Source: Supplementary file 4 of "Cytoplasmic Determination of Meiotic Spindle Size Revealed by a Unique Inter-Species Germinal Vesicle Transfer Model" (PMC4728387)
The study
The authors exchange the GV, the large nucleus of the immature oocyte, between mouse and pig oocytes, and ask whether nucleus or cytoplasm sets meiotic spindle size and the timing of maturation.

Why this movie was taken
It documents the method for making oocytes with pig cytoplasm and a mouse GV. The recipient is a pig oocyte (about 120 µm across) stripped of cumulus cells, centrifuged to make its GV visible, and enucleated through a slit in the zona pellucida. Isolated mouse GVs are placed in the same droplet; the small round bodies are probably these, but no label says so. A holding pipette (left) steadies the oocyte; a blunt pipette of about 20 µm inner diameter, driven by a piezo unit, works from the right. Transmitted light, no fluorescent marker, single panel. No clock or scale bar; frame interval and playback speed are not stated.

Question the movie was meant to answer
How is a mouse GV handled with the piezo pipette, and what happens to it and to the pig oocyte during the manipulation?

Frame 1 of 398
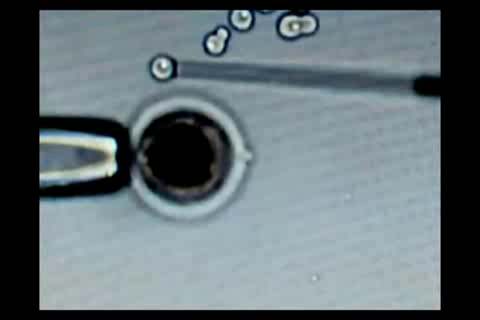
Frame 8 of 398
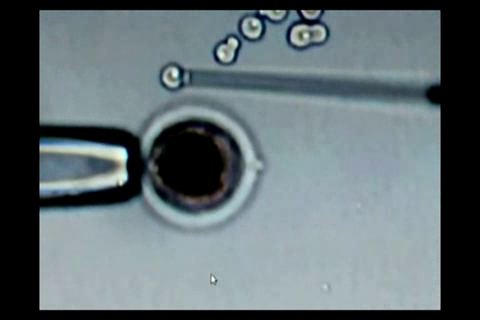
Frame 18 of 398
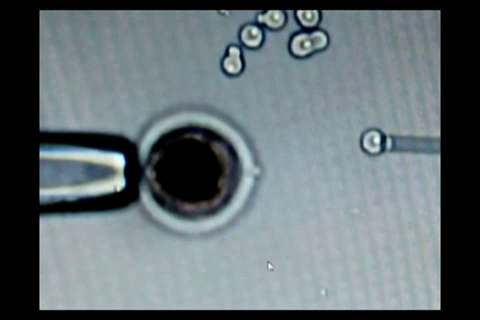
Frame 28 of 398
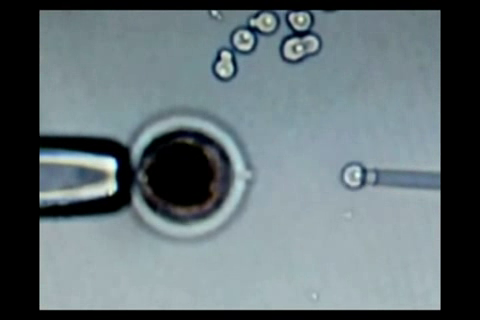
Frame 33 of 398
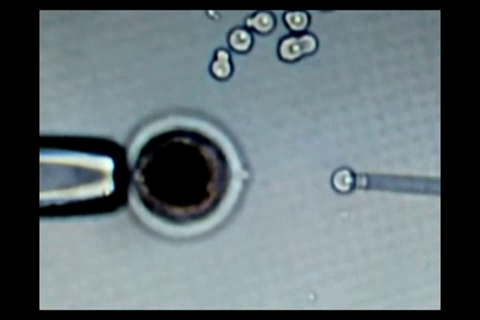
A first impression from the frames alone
The liquid column works as a volume gauge and suggests the whole mouse GV has left the bore by the late flush. Seen: before uptake (frames 1-12), with the GV almost entirely outside, the dark front lies about nine GV widths from the mouth (rough contact-sheet estimate). At frame 386 it lies only about four to five GV widths from the zona crossing. Even if a hidden tip reached almost the far side of the ooplasm, the liquid column would now be shorter than it was before the GV was taken up. Inference: if liquid does not slip past the plug and the bore is nearly uniform, the GV's full volume plus some medium has been expelled. This argues against the notes' remaining option that the GV is still in a hidden tip. At frame 321 the column is already close to its starting length if the tip ends at the visible ooplasm margin, so most of the GV may have left before the flush. The gauge does not show whether the GV is in the cytoplasm or beside it, or whether part of it was drawn back when the front retreated.

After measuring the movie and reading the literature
Pipette's fluid column suggests the nucleus was expelled
In one filmed injection, a speck on the pipette reveals where its hidden tip is, and the fluid behind the mouse nucleus shows that the pipette was still nearly fully loaded deep inside the pig egg, then pushed out more volume than the whole plug, as the authors' method says it should.

This concerns one injection. The position of the mouse nucleus after it enters the dark pig egg was never seen: there is no DNA label, no visible tip and no later image of this oocyte. Slip of liquid past a stuck nucleus during the fast flush cannot be tested in this movie.

The first reader proposed that the dark fluid front behind the nucleus works as a volume gauge. The measurement holds. Before uptake the column from mouth to front is 236-241 px. After the flush (frames 388-392) the front is at 318.5 px, so even a tip at the far ooplasm margin leaves at most about 205 px. Image scale is constant and the outer pipette width shows no strong taper.

The hidden tip can be estimated. A mark on the pipette's lower edge lies 163-166 px from the mouth where both are visible (frames 172-174 and 200-215). It moves inwards with the pipette and stops near 276 px from frame 327. It is the deepest edge minimum in 19 of 19 sampled frames from 321 to 391, with a near tie in 376. This puts the mouth at about 111 px, at the far oolemma, where the ooplasm edge bulges. That it is the same mark throughout is inferred.

On this basis the pipette was still nearly fully loaded in frames 327-374: 307-316 px, against 307-320 expected from the empty column plus the plug. Frames 321-323 read lower, 299-302 px, so a little leading liquid may already have gone, but not most of the nucleus, as the reader suggested. In frames 375-388, with the mark nearly still, the front runs 106 px forward and the column falls to 202-205 px. The loss, about 111 px, exceeds the 71-84 px plug. The later retreat of the front looks like pipette withdrawal: front-to-mark is 39 px before and 36 px after. The mark is not found in frame 393 and is ambiguous in 398.

So the plug probably left the bore (about 85%). Whether the nucleus lies in the cytoplasm or beside it is untested. Ooplasm swelling was not reliably detected, and the other three movies show different steps.

The paper's Methods already say the pipette is advanced almost to the opposite side and the nucleus expelled there; the supplement and Fig. 1 agree, and a review repeats it. A related piezo protocol judges volume by GFP. The column accounting is a check on technique that agrees with the stated method and adds no new biology.

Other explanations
1. GV stuck in the tip while liquid slips past during the flush (about 10%). For: tip hidden, flush fast, slip not testable. Against: from uptake to frame 374 the column matches the expected load to about 5%, but that covers only slow handling.
2. Front motion is only pipette motion (about 2% for 375-392). True for 321-327, where mark and front move together, and likely for 392-397. For 375-392 the near-stationary mark speaks against it.
3. Bore taper makes the inequality false (about 3%). Outer width is constant to about 1 px late.
4. Part of the GV drawn back at the end (about 5%). Front-to-mark 39 then 36 px speaks against it if the mark is the same; frame 398 blends two positions.
5. GV out of the bore but not in the cytoplasm: not excluded by any volume gauge. Methods and Fig. 6A show only that the procedure can place it there.

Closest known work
Nearest: PMC4728387 (source, opened), which states deep insertion, puncture and expulsion; it has no volume accounting. PMC5767640 (passages opened): review repeating the protocol as its ref 37; no gauge. PMC8446388 (passages opened): piezo mRNA injection of mouse oocytes with mercury and PVP in the pipette, inserted to 1/3-2/3 of the oocyte; volume consistency judged by GFP, not by column length. Two searches on interface gauges found no match among titles and abstracts; the search was limited (5 of 10 used). Left as new: only the column-and-mark accounting of this one injection.

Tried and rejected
Zoom change: rejected, zona radius constant. Seeing the tip by stretching dark pixels: only short wall segments at the ooplasm edge. Two dark specks near x=330 and 385 as glass marks: they belong to the dish, and may contaminate mark readings in 225-313. Taper as a depth gauge: too little taper. Ooplasm swelling as independent proof: threshold-dependent. Ring at the zona crossing as the GV: unlikely, it stays there while the bright beads pass. Mark tracking through 176-194: no consistent reading, mouth hidden by the zona and competing minima.

